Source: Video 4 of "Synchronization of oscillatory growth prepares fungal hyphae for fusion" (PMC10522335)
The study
The authors image fluorescently tagged proteins in living hyphae of Arthrobotrys flagrans, growing alone or approaching a fusion partner, and use a mathematical model, to ask how signalling between hyphae starts and how it relates to tip growth.

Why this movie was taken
It is part of the description of single growing hyphae. One strain carries both GFP-SofT (green), a protein required for hyphal fusion and thought to help generate a signal, and mCherry-ChsB (magenta), a chitin synthase used as a marker of cargo transported for polarised growth. Live confocal imaging, 63x oil objective; hyphae were grown on thin low-nutrient agar. The same hyphal tip is shown three times: GFP-SofT (top), mCherry-ChsB (middle), merge (bottom). The printed clock runs from 00:00 to 19:48, read as minutes:seconds; the frame interval is not stated. Scale bar 1 µm. A caption card stands beside the first frame.

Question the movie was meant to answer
Where are SofT and ChsB in a growing hypha, does either change over time, and how do the two compare in place and timing?

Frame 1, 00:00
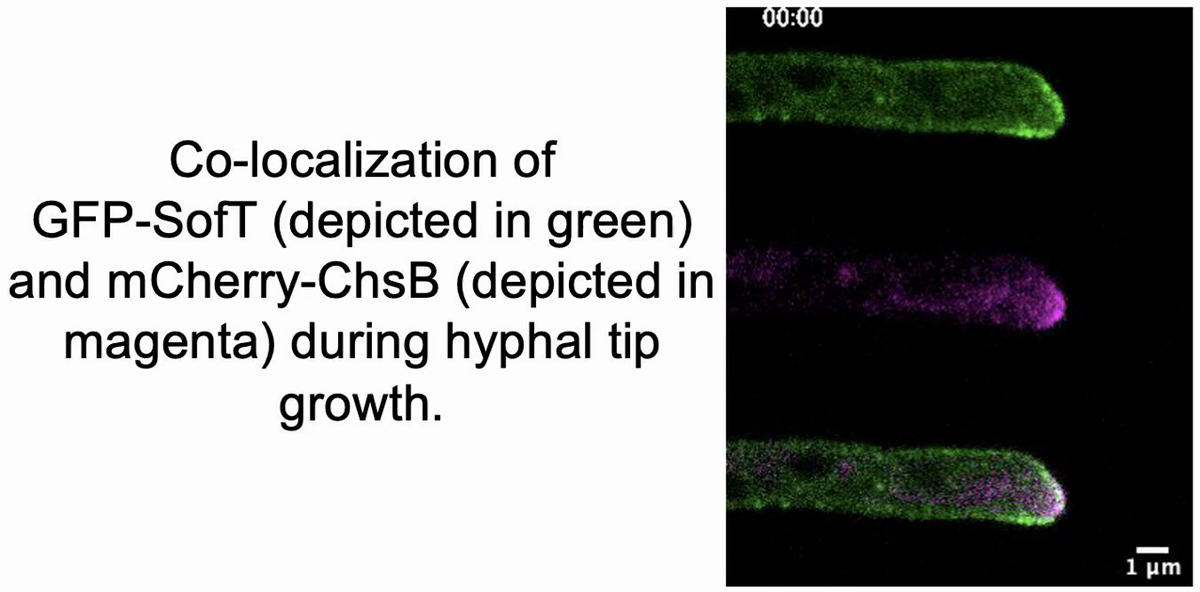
A fungal hypha lengthens only at its tip: motors carry secretory vesicles along the cytoskeleton to the apex, where they fuse and deliver membrane and wall-building enzymes. ChsB, a chitin synthase, is part of this cargo, so mCherry-ChsB reports where wall synthesis machinery is being sent. SofT belongs to the fusion machinery; in *Neurospora*, its relative SO appears in pulses at the tips of cells courting each other, alternating with a MAP kinase module. This hypha has no partner in view, so the movie asks whether SofT already visits the tip during solitary growth, and whether it comes and goes with the growth cargo.

At the start the hypha is polarised, with both proteins at the tip but distributed differently. ChsB is densest as a cap at the extreme apex, slightly off the axis, with a fainter streak trailing back through the cytoplasm, probably cargo in transit or recycling endomembrane. SofT lines the cortex far behind the tip and is enriched around the dome, most strongly on the flank toward which the ChsB cap leans. They overlap at the apex, but SofT reaches further back. Rounded gaps in the SofT signal are probably vacuoles or nuclei that exclude it. One frame cannot show growth or oscillation.

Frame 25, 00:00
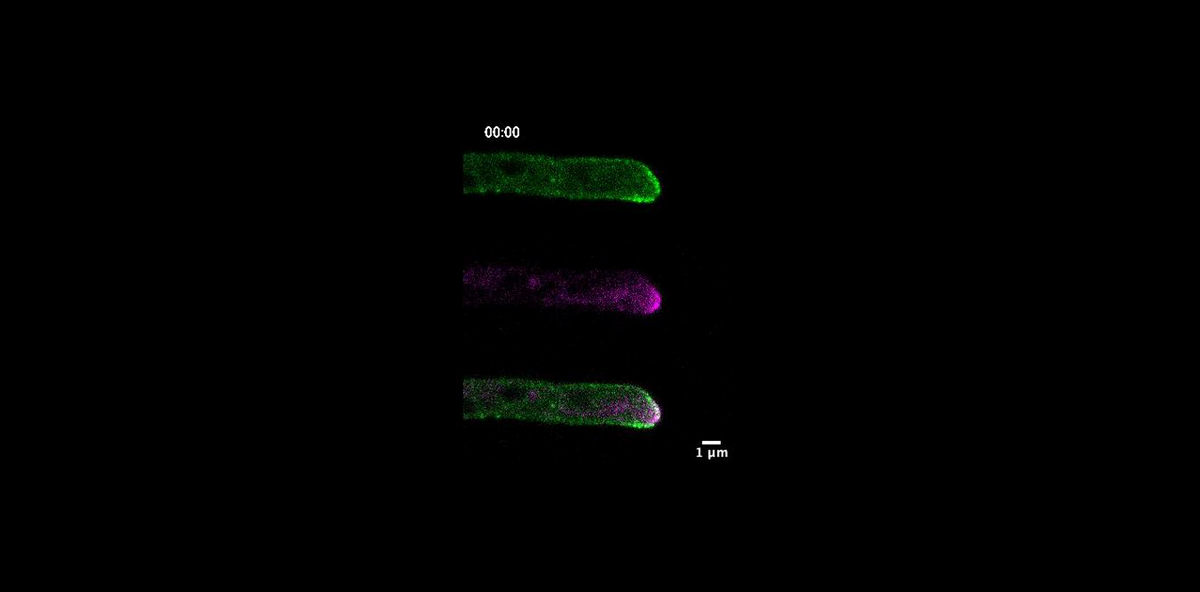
The hypha has not changed: the clock still reads 00:00, and the smaller tip is the same moment shown at lower magnification, so neither growth nor protein movement has occurred. SofT still marks the cortex and is strongest at the dome and its flank, while ChsB remains concentrated at the extreme apex.

This is therefore the baseline for what follows. Against the scale bar the hypha is a little over 2 µm wide, and the ChsB cap occupies only about the last micrometre, so delivery of wall-building cargo appears focused on a small part of the surface. If SofT arrives with that cargo, the two should later brighten and fade at the apex together; if it is recruited separately, for instance from the cytoplasm to the membrane, their timing could differ. Shared position at one moment cannot separate these possibilities.

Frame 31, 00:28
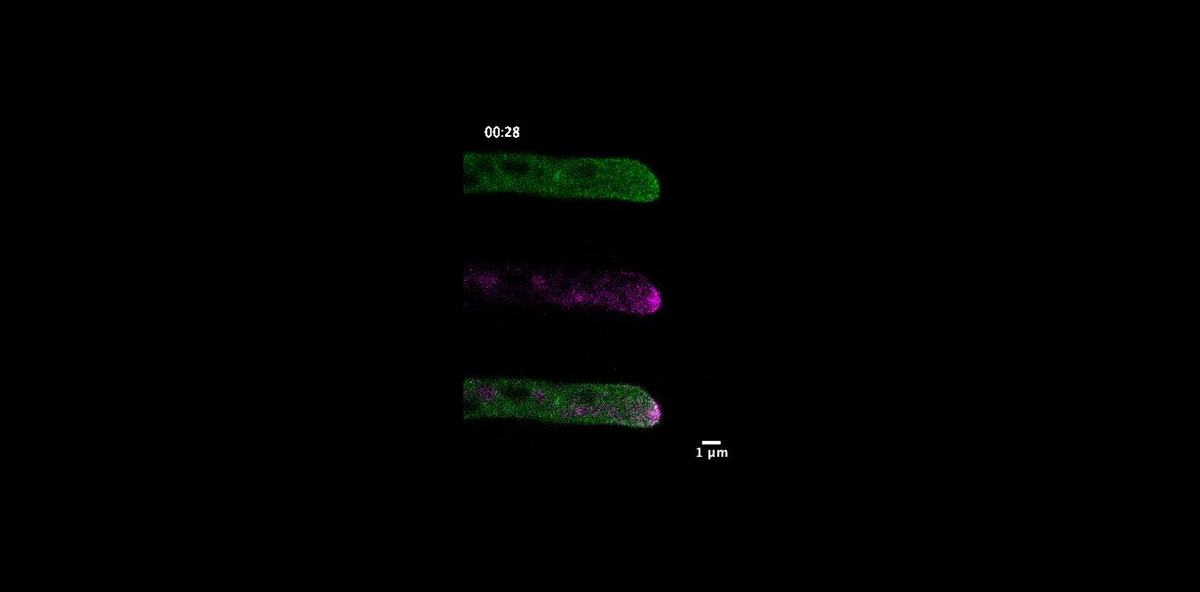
SofT has left the membrane while the growth machinery stays in place. Within 28 s the bright SofT lining at the dome, its flank and the cortex further back has almost gone, and the cytoplasm has become more evenly bright, making the excluded compartments stand out. The interior gain argues for release of existing protein into the cytosol over bleaching or degradation. A focus shift is unlikely to explain it, because the hyphal outline and the ChsB cap remain sharp.

ChsB still marks the apex, now as a slightly tighter wedge, with patches in the cytoplasm behind it. SofT's membrane attachment is therefore not tied to the presence of ChsB cargo, which favours separate recruitment, perhaps switched by phosphorylation or a membrane-bound partner; neither is visible here. The tip has not measurably advanced, so growth in this interval is too small to relate to SofT's departure. One loss is not yet an oscillation: SofT must return.

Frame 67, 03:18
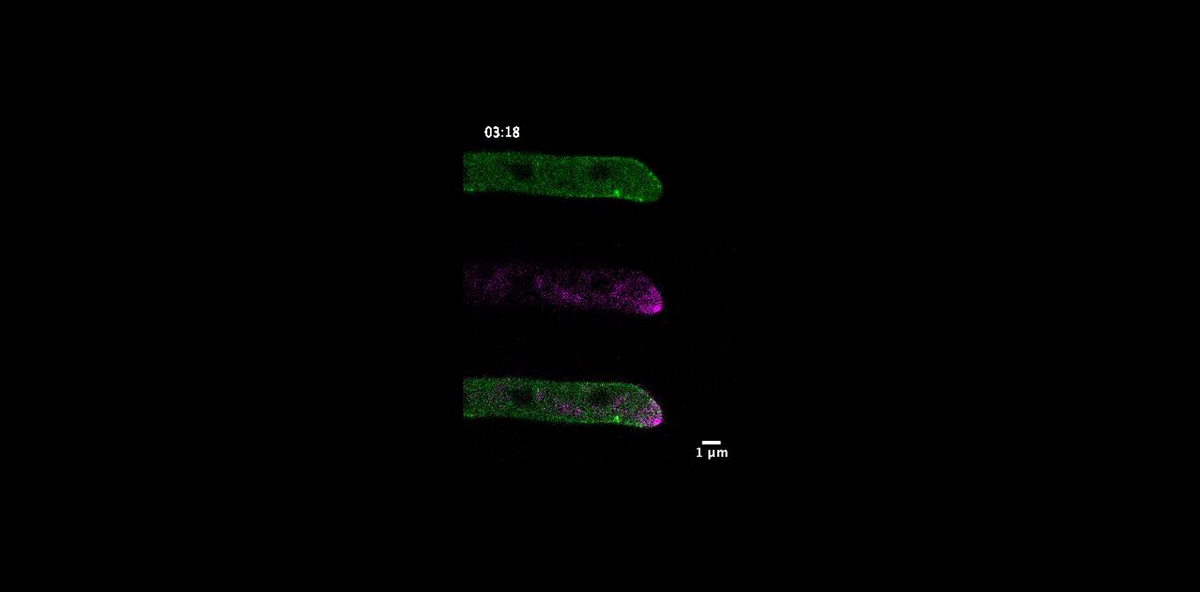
SofT is beginning to return to the membrane, slowly and in patches. After its release it stays almost wholly cytosolic for about another minute. From about 01:53 small SofT spots appear along the cortex, mostly on the flank toward which the ChsB cap leans. By 03:18 there is a brighter cluster just inside that flank, about 2.4 µm behind the apex, and a thin, broken line around the dome. Loss took less than half a minute, whereas rebinding is still weak after almost three minutes, so release and recruitment probably have different controls. The spots may be sites where cytosolic SofT first gathers, though a link to endocytic patches is also possible.

ChsB loosens and dims at the apex around 02:21–02:49, then regathers by 03:18 as a dense focus near that same flank, while SofT is still sparse. Growth cargo may therefore refocus before SofT binds, but one instance cannot prove coupling. The brightest SofT cluster has no matching ChsB spot, which supports separate recruitment.

The tip stands still until about 02:49 and then moves forward by roughly 0.05 µm as ChsB regathers, so extension may be resuming.

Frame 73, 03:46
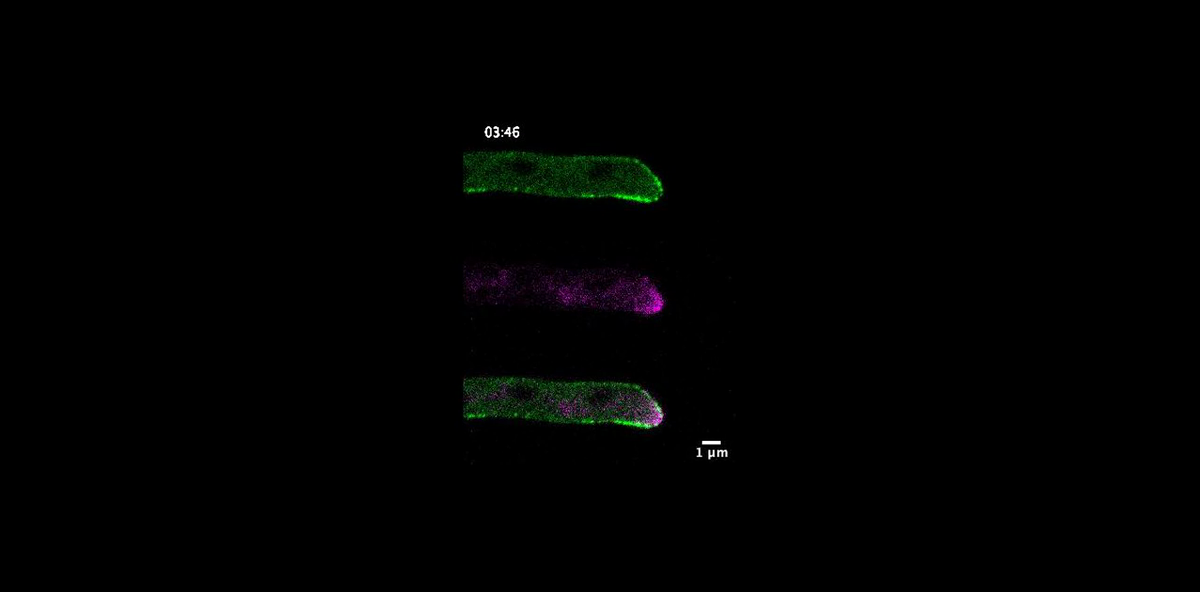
SofT has switched back onto the membrane, completing one cycle of release and return in a hypha with no visible partner. Within 28 s the faint, broken lining has become a bright band about 2 µm long on the flank that carried it at the start, with a beaded line around the dome and further patches along the same side behind it. The cytoplasm dims, so existing SofT is probably moving from cytosol to cortex. The earlier cluster is no longer distinct within the rear of the band, and may have been a seed. A lag of minutes that ends in a rapid rise is what one would expect if bound SofT, or a partner, promotes further binding. That feedback is inferred.

ChsB stays at the apex, about as dense as 28 s before, its sharpest focus slightly more spread. SofT again extends behind ChsB, favouring separate recruitment.

The tip gains about another 0.07 µm, so this hypha, at rest for almost three minutes, is extending as SofT binds and ChsB is focused. The step is small, and one return does not establish a regular rhythm.

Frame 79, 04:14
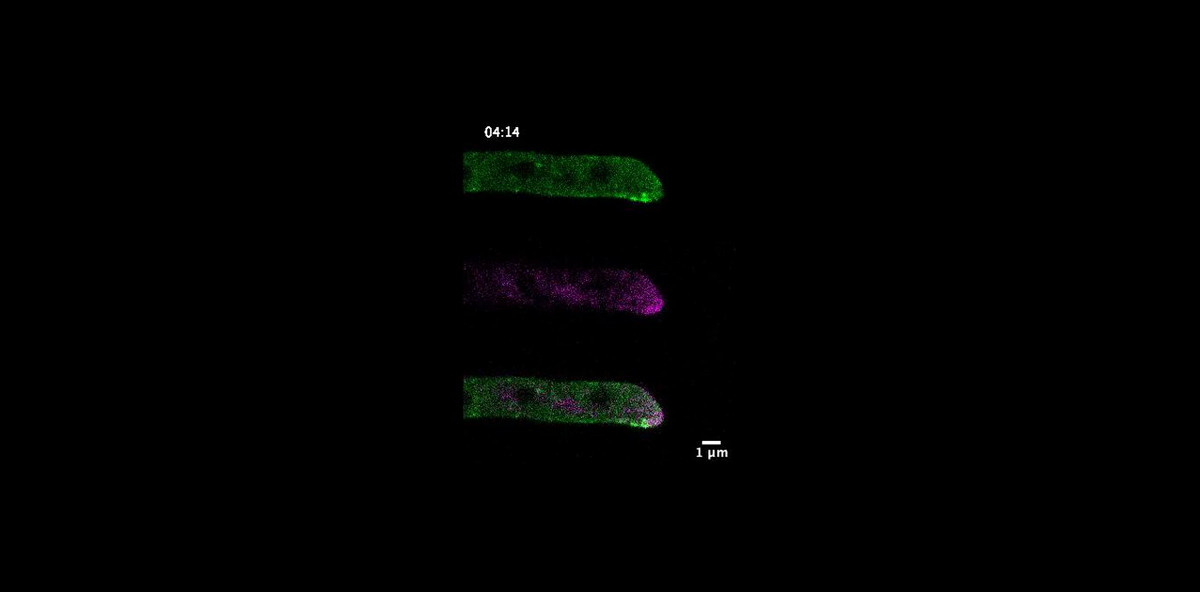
SofT is leaving the membrane again, so its bound state was a brief pulse: weak at 03:18, full at 03:46 and mostly gone by 04:14. The beaded lining of the dome and the patches further back have faded while the cytoplasm brightens, again pointing to release into the cytosol. Release is uneven this time. A remnant a little over 1 µm long persists on the favoured flank just behind the apex, where SofT was densest. Those molecules may hold each other in place, or there may simply be more of them to remove. A small spot just inside the remnant could be an internalised patch or a fold of membrane; one frame cannot tell.

ChsB keeps an apical focus, but its peak dims by about a fifth and spreads, so growth cargo starts to loosen in the same step in which SofT leaves. SofT's release does not require growth cargo to leave the apex, though the two may be losing focus together. The tip, which had just moved forward, stops. The two releases seen so far began about 3 min 46 s apart, suggestive of a rhythm but too few to establish one.

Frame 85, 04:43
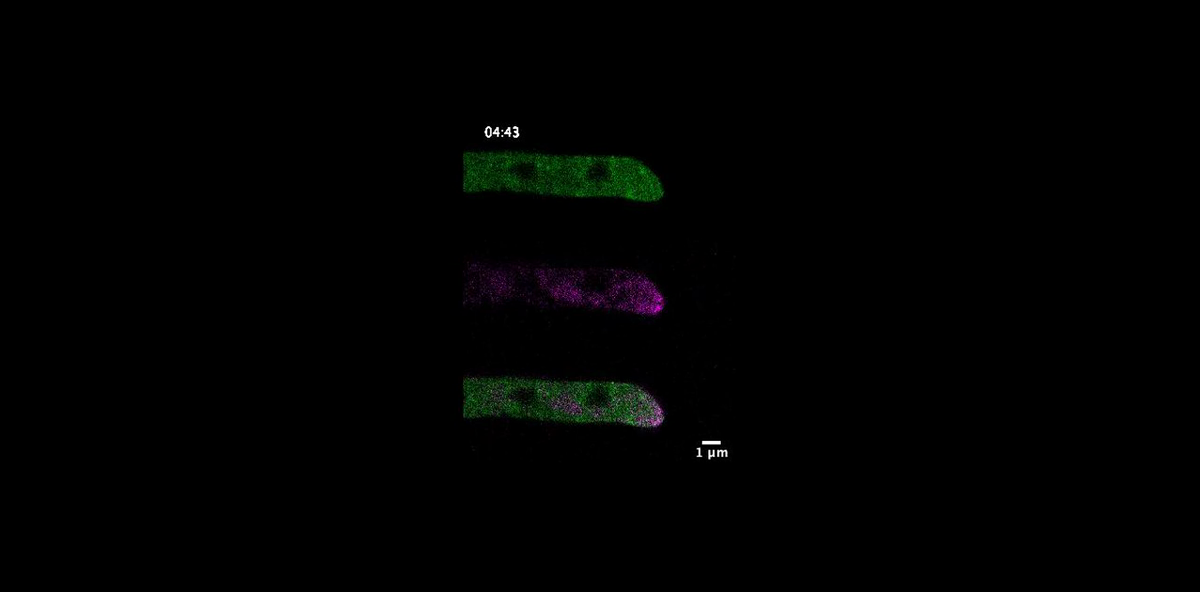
SofT has now finished leaving the membrane, and the hypha is back in the fully cytosolic state it showed after the first release. The remnant on the favoured flank has dispersed within 29 s, leaving at most a slight haze there, while the cytoplasm is evenly bright and the excluded compartments stand out again. The dense patch was therefore only the last to go, not a stable anchor. The small spot inside it has gone too, so it left no lasting internalised body in this focal plane.

From full band to cytosol took at most 57 s, against minutes for the preceding return, so SofT spends most of this cycle unbound. The first release may have begun before recording started, so my 3 min 46 s spacing is only approximate.

ChsB still occupies the apex, with a somewhat smaller, less dense focus. That modest change could be fluctuation, and the tip has not measurably advanced.

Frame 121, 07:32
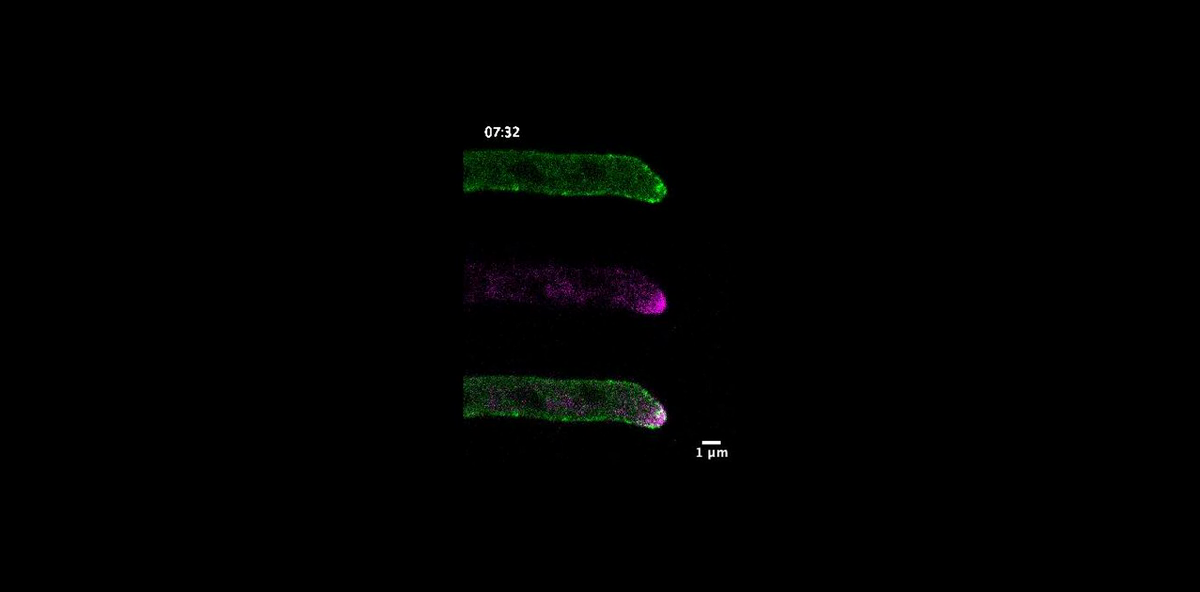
SofT has returned to the membrane for a third bound state, this time after the growth cargo refocused at the apex. ChsB loosens into a diffuse haze between about 05:11 and 06:07, gathers again by 06:36 and forms a dense cap by 07:04, when SofT shows little more than a bright apical spot and a smaller one on the flank opposite its favoured side. By 07:32 SofT lines the dome and both flanks in beads, strongest at the apex, while the cytoplasm dims.

ChsB's loosening and refocusing around 02:21–03:18 now looks like part of a cycle that also precedes SofT's return. Cargo may deliver a membrane partner for SofT, or a shared upstream oscillator, perhaps calcium or actin, may drive both; neither is visible. SofT's spread well beyond the cap still argues against simple co-delivery.

SofT was bound at 00:00, 03:46 and 07:32, suggesting a period near 3 min 46 s. The tip rests until about 05:39 and then advances about 0.15 µm by 07:32, as ChsB gathers and SofT returns. With the similar small step around 03:18, this hints that extension comes in pulses with the cycle, although each step is close to the limit of what can be measured.

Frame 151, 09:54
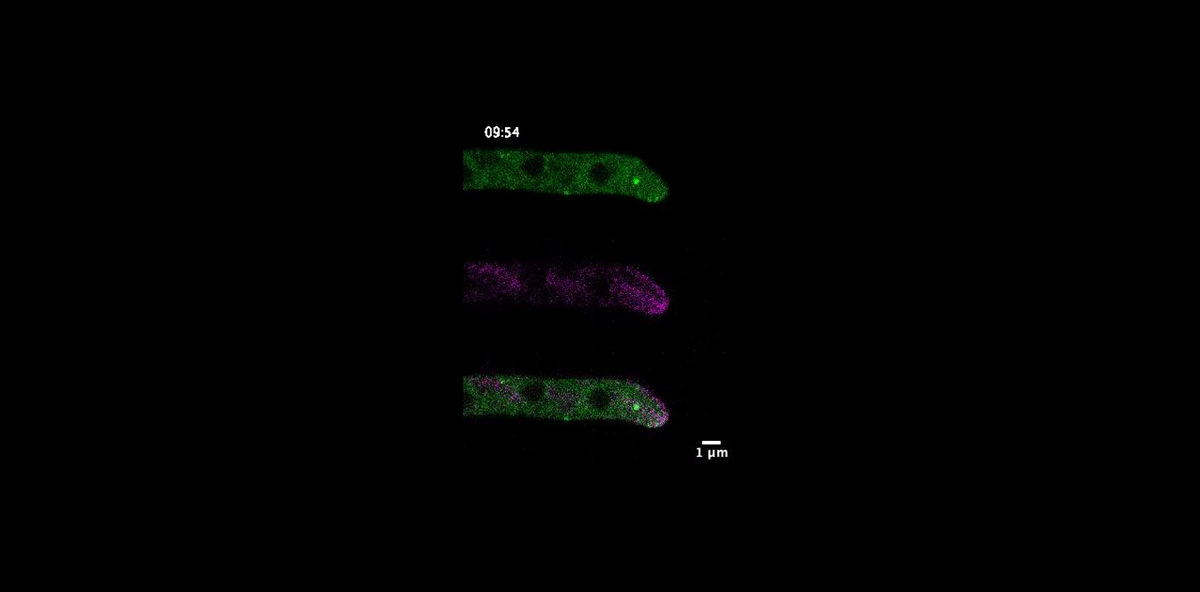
SofT releases from the membrane for a third time, the sides first and the apex last, and the growth cargo loses focus with it. By 08:01 SofT has faded from the flanks but still clusters at the dome over a dense ChsB cap. By 08:29 it is almost wholly cytosolic, repeating the earlier release within about 57 s. ChsB begins to loosen in that same step, then keeps spreading and is diffuse through the tip by 09:54. This third loosening, again between SofT pulses, supports a shared cycle in which cargo starts to disperse as SofT leaves and refocuses before it returns.

Unlike the previous release, this one leaves a bright SofT body inside the tip. A cluster already sits about half a micrometre beneath the dome's side at 08:01, and the body at 08:29 lies close by, so it may have come from the cortex, although the sampling is too coarse to follow it. It persists through 09:54, moving from about 1.1 to 1.7 µm behind the apex and deeper into the cytoplasm, without a matching ChsB spot. It is probably a protein cluster or internalised membrane, but its slow drift does not resemble typical long-range, motor-driven endosome transport.

The tip pauses until about 08:29 and gains less than 0.1 µm by 09:54, so extension slows once SofT and cargo disperse.

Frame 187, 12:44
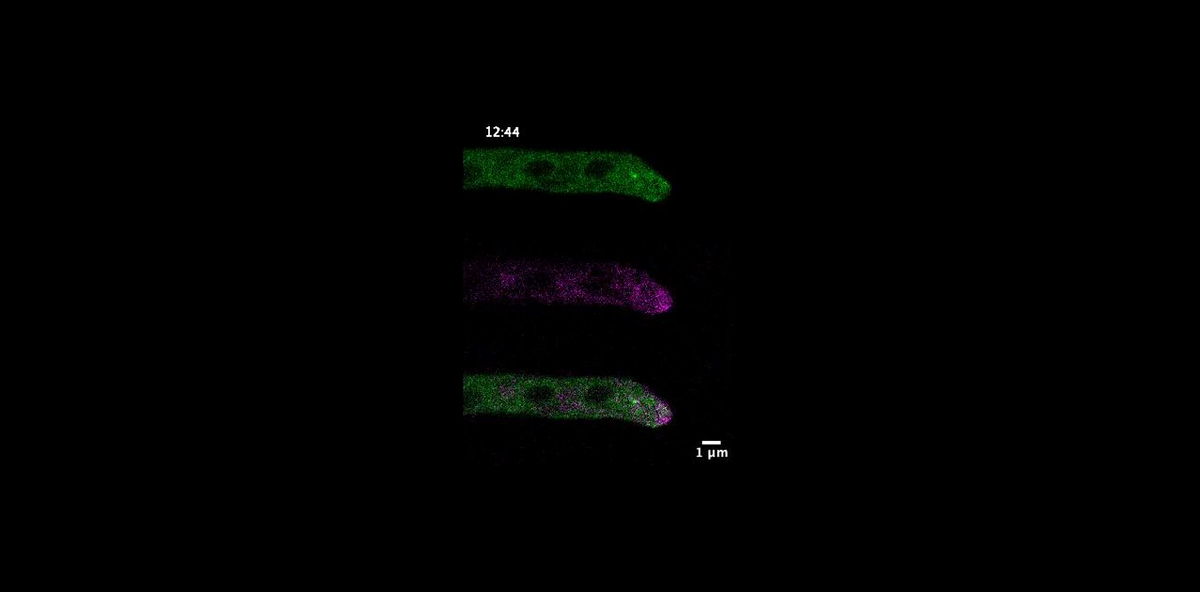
SofT completes a fourth visit to the membrane, and ChsB cargo again gathers before it and disperses as it ends. ChsB refocuses at the apex from about 10:22 and is dense by 10:50, when SofT shows only a few cortical spots. SofT then beads along the dome and both flanks at 11:19, concentrates around the dome at 11:47, and is nearly all cytosolic by 12:15, a release within 28 s. ChsB loosens over the same step and is diffuse again by 12:44.

Bound states near 00:00, 03:46, 07:32 and 11:19–11:47 now make a rhythm of nearly four minutes convincing, without any visible partner. The order fits cargo priming the membrane, or one upstream oscillator driving both with a lag; timing alone cannot choose.

The internal SofT body survives this pulse, so it is not drawn back to the membrane with the rest. It retreats to about 2.8 µm behind the apex by 11:19, returns to about 1.6 µm by 12:15 and dims by 12:44, dissolving or leaving focus. That is wandering rather than directed transport.

The tip gains roughly 0.15–0.2 µm, nearly all of it by 11:47, and almost none as both proteins disperse. This is the third rise-and-pause that fits the SofT cycle, still small and from one hypha.

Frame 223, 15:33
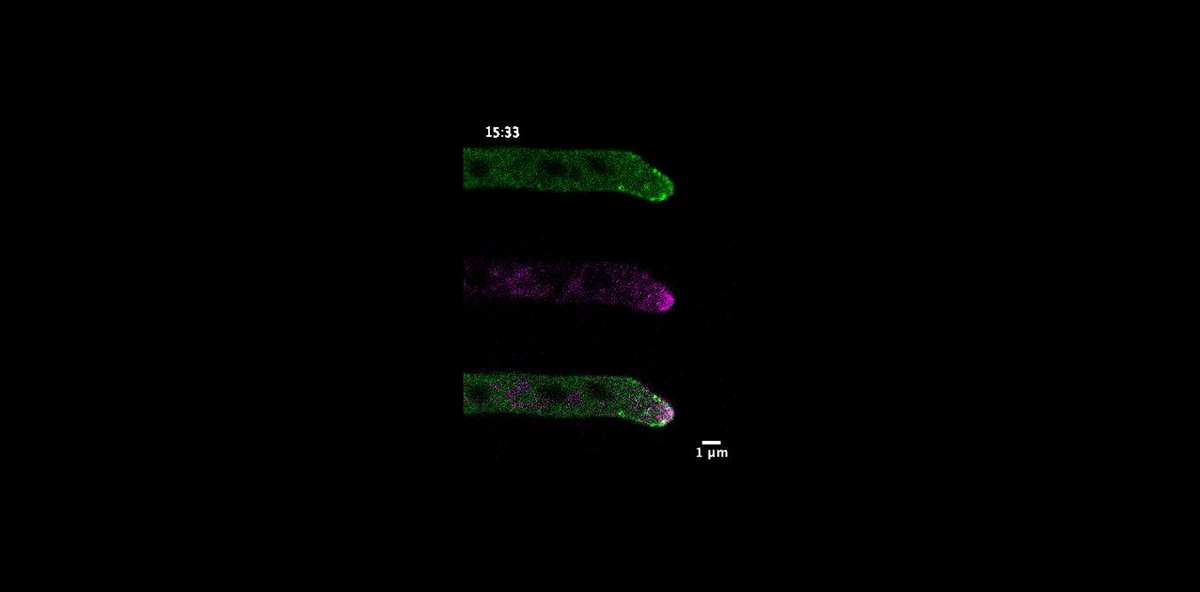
SofT is entering a fifth membrane-bound state, and once more growth cargo has gathered at the apex first. ChsB stays dispersed through the tip until 13:40, begins to refocus from about 14:09 and forms a dense cap by 15:05, when SofT shows only sparse cortical spots. By 15:33 SofT beads the dome and both flanks while its apical beads are strongest. ChsB regathers more gradually than before, but the dense cap again comes about 28 s before SofT beading, as in the previous two cycles. This still fits either cargo priming the membrane or a shared oscillator.

This pulse comes about four minutes after the last, keeping the rhythm. The SofT beads reach roughly 2 µm back along the flanks, well beyond the ChsB cap, so cargo could at most trigger recruitment rather than carry all the SofT.

Small SofT spots come and go inside the tip between 13:12 and 14:37, well after the last release. The brightest, about 0.8 µm behind the apex at 14:09, is gone by 14:37, while another remains about 2.5 µm back. Whether either is the earlier body is unclear.

The tip gains about 0.15 µm, most of it after 13:40 as ChsB regathers, but more evenly than in the earlier steps.

